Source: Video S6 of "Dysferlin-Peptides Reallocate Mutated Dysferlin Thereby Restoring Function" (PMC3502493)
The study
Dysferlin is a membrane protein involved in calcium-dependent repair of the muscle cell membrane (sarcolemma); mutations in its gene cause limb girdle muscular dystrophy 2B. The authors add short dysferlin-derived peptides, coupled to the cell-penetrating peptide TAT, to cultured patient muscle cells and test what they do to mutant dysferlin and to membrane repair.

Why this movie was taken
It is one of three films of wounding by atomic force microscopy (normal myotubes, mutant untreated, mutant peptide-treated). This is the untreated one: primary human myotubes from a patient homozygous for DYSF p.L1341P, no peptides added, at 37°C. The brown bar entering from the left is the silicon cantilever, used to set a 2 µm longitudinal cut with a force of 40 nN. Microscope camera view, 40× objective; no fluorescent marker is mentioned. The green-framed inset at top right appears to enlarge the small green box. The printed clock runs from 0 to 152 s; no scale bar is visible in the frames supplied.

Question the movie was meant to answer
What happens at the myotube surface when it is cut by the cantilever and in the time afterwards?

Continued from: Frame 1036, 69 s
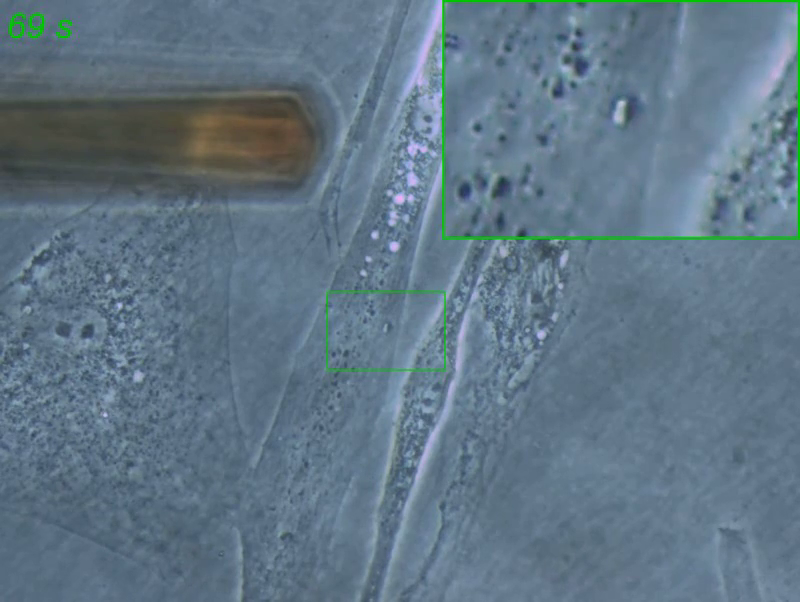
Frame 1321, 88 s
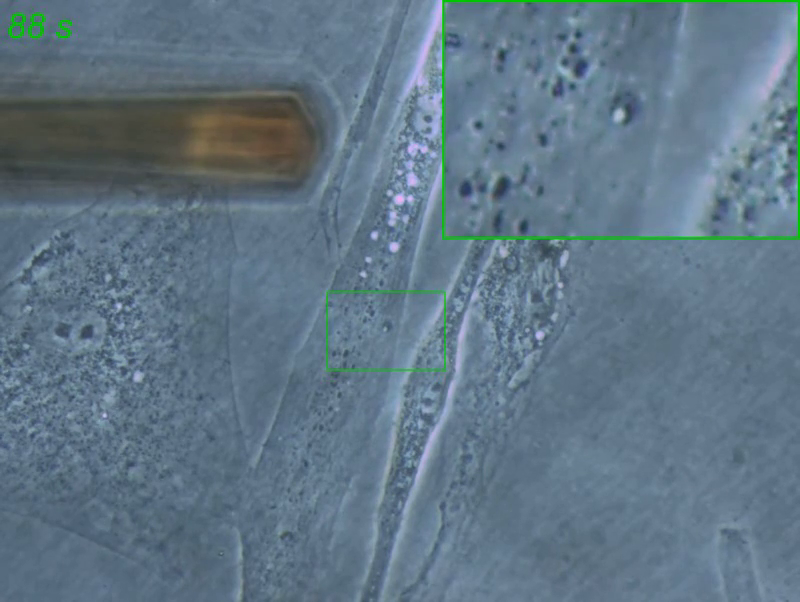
The suspected wound site is remodelling again in the myotube. The bright body stays elongated along the cell axis until about 71 s, shortens steadily to about 79 s, then remains a compact spot a little over half its former area. The dark rim facing the border becomes broader and curves around its upper end, so by 88 s bright and dark parts together look like one rounded body. Nearby granules keep their size and contrast, making focus drift an unlikely cause.

A bleb or swollen vesicle pulled round by membrane tension again fits better than a rigid slit, perhaps through merging of the two apparent lobes. The dark part could be its refractile edge or material gathered around it. A slit drawing partly closed would also shorten the bright part, but the dark part has grown as the bright part shrank and the lesion as a whole has not become smaller, so this is not evidence of resealing. No granules visibly converge, and the border holds without gross outflow or contraction.

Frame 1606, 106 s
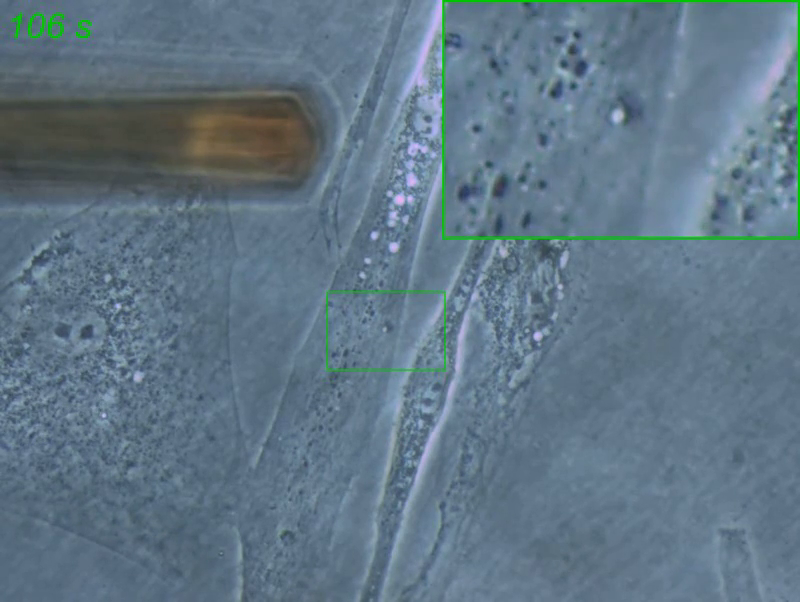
The suspected wound site persists in the myotube, about 100 s after the probable cut, and is changing only slowly. Its bright part stays a compact, roundish spot inside the far border and becomes, if anything, about a fifth larger. The dark rim loses its curve over the upper end and by 106 s is a more diffuse patch on the side facing the border, though it covers about the same area as before. Granules nearby keep their contrast, so focus drift is unlikely to explain all of this.

The single rounded body I described at 88 s was therefore transient. A bleb or swollen vesicle flattening or changing its tilt could soften its refractile edge in this way, as could gathered material spreading out. Since neither the bright nor the dark part has shrunk clearly, I see no closure.

No granules converge and the border holds without outflow or contraction. Persistence fits weak repair with L1341P dysferlin, but cannot distinguish an open tear from a sealed scar.

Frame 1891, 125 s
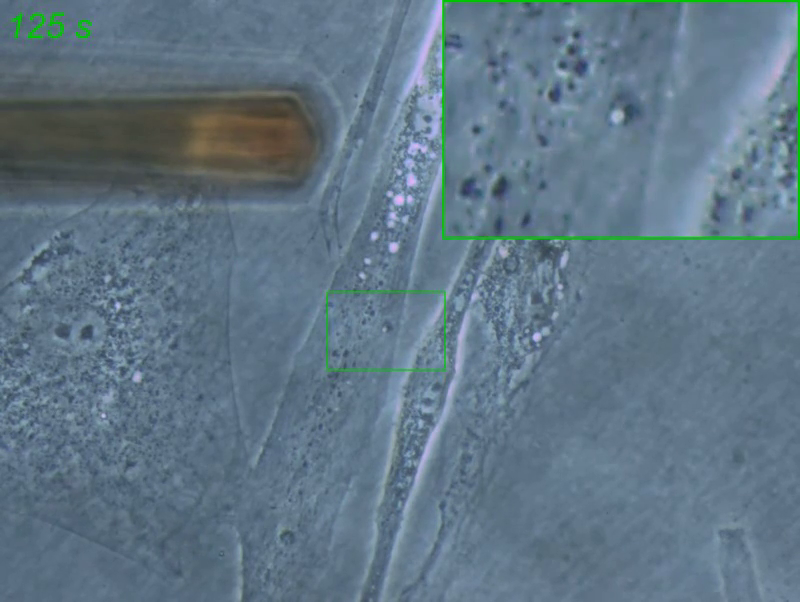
The suspected wound site has neither closed nor spread in the myotube and seems to be holding a near-steady form about two minutes after the probable cut. The bright part stays a compact spot inside the far border, perhaps slightly rounder. The dark rim wavers in shape and partly curves over the upper end again around 119 to 122 s, without a lasting gain or loss of area.

A small bleb or swollen vesicle whose tilt or curvature fluctuates would behave this way. So would a wound scar on a gently moving cortex, and a slit that was still gaping and under tension would more likely keep widening. Neighbouring granules hold their places without gathering, and the border remains continuous, so the cell is not visibly losing cytoplasm or contracting. Lasting damage is compatible with weak repair by L1341P cells, but only a dye or calcium reporter could show whether the membrane is still open.

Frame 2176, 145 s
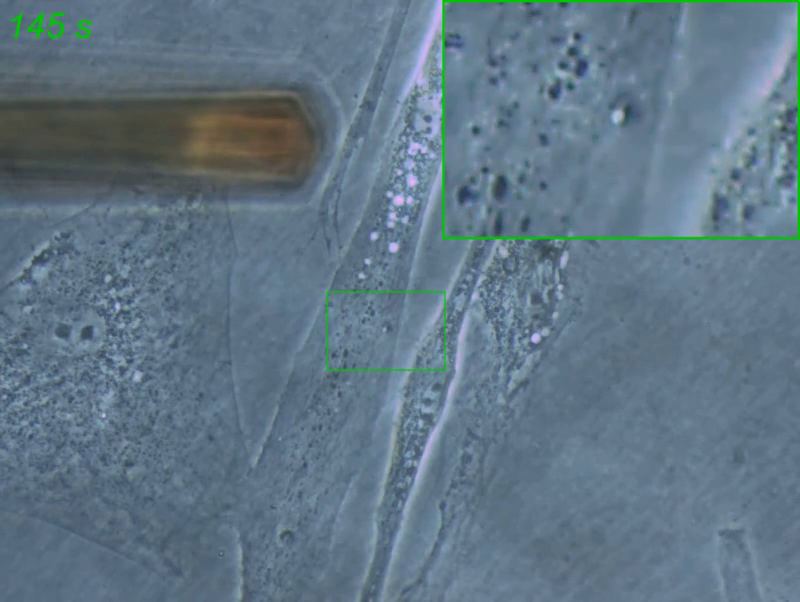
The suspected wound site did not visibly close, spread or burst over these 20 s, so the myotube still carries this local defect about 140 s after the probable cut. The bright spot inside the far border keeps its place and rough size, and the dark rim beside it only wavers, ending perhaps slightly more compact, which is no more than its earlier fluctuation.

The larger pair of dark granules near the cell axis shifts slightly while the border holds, which fits continued local jostling in cytoplasm that is neither streaming toward the site nor leaking out. A settled bleb, clustered unmerged vesicles or a scar would all look this steady. My last note leaned too far against an open slit, because one can stop widening once the cortex around it has relaxed.

Persistence remains compatible with failed repair by L1341P cells, but the membrane's seal cannot be read here.

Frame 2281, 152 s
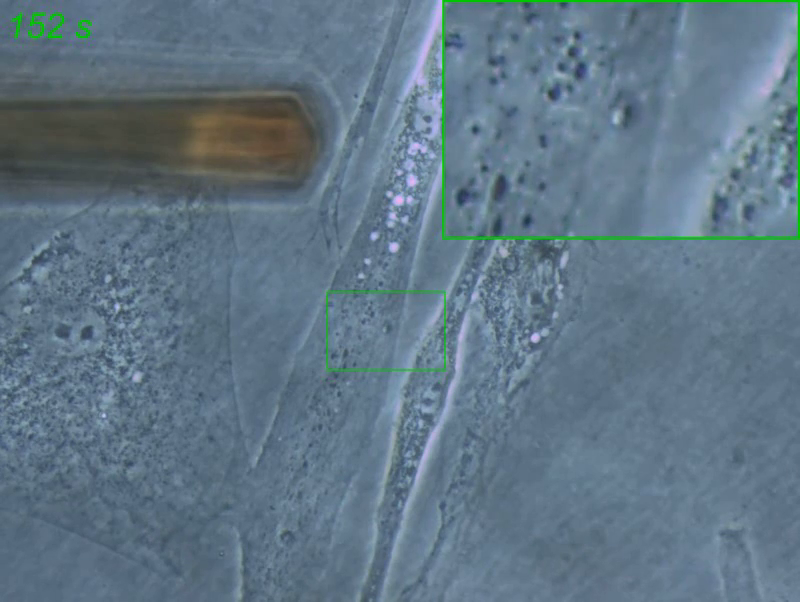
The suspected wound site remains in the myotube to the end of the recording, with only a small late change that does not amount to visible closure. The bright part inside the far border holds steady until about 150 s, then narrows and dims within a second. Nearby granules soften at almost the same moment, so a slight focus or image-quality change probably accounts for part of it. A bleb tilting or flattening could account for the rest, and two seconds are too few to call it settling. The larger axial granules jostle while the cluster and border hold, with no outflow, contraction or visible gathering at the site.

About 147 s after the cut, the defect has thus stayed local and persisted. The companion films behave differently: in the normal myotube the tip leaves a small bright speck that fades mostly within a few seconds, and in the peptide-treated L1341P myotube it leaves a larger streak that fades mostly within about 12 s, whereas here a body grew and lasted. That fits poor repair in untreated L1341P cells, but these are single cells, and only a dye could separate an open membrane from a sealed scar.

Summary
Cultured human myotubes are syncytia enclosed by a sarcolemma. In healthy muscle, calcium entering through a tear triggers vesicle fusion and capping, supported by dysferlin; here only L1341P dysferlin is encoded. The myotube looked intact at 0 s. From about 3 to 5 s the cantilever rested over it, and on its release a thin pale streak, absent before, ran along the cell axis just inside the far border, beside the former tip position. This is probably the cut. The culture was then moved. By 12 s most of the streak had faded, but its upper end remained as a bright speck that grew to an elongated body, largest at about 22 s. The body lengthened to 35 s, shortened by 45 s, gained a dark rim from about 43 s, lengthened again to 62 s, and shortened between about 71 and 79 s. It then stayed compact to 152 s, slightly dimmer at the end. The border stayed continuous, nearby granules only jostled, and no contraction, outflow or visible vesicle gathering occurred. The damage stayed local, without visible restoration of the original surface.

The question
Largely answered for shape, not for sealing. The cut appears at 5 s, most of its track fades within about seven seconds, and one end swells into a defect that persists. The 5, 12, 30, 69 and 152 s frames show this best. In the companion films the normal myotube's mark fades mostly within a few seconds and the peptide-treated one's mostly within about 12 s, so persistence fits poor repair in untreated L1341P cells. In laser-wounding work, dysferlin-deficient human myotubes likewise did not restore integrity within 280 s (PMC3274833). Each film shows one cell, and a sealed bleb or scar could look the same. Without a dye or calcium reporter, resealing and dysferlin's role cannot be judged.

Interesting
1. The lesion grows over about 15 s after the cut, then shortens and lengthens twice. This could be swelling vesicles, a bleb or cortical retraction. I am confident of the change, not its cause. FM dye, a calcium reporter and a membrane marker, imaged with and without external calcium, would separate these.

2. A dark rim forms on the side facing the border. It could be annexin-rich cap material, a collar of actin, or merely a refractile edge; I am unsure. Tagged annexin A1 or A2, MG53 and F-actin, followed by electron microscopy of the same site, would test this.

3. The myotube contains large, round, bright bodies. In a vacuole-rich neighbour that the cantilever was not seen to cross, an elongated and a round body rearrange by about 30 s into one distinct round body, and a paler one is seen beside it by about 107 s, so they probably shift past each other in depth and need not merge. These bodies could be lipid droplets, which accumulate in slow-twitch fibres lacking dysferlin (PMC9820290), or enlarged endolysosomes. A cell in the normal film also holds bright round bodies, so a link to the mutation is speculative. BODIPY and LAMP1 labelling, z-stacks and matched normal myotubes would test this.

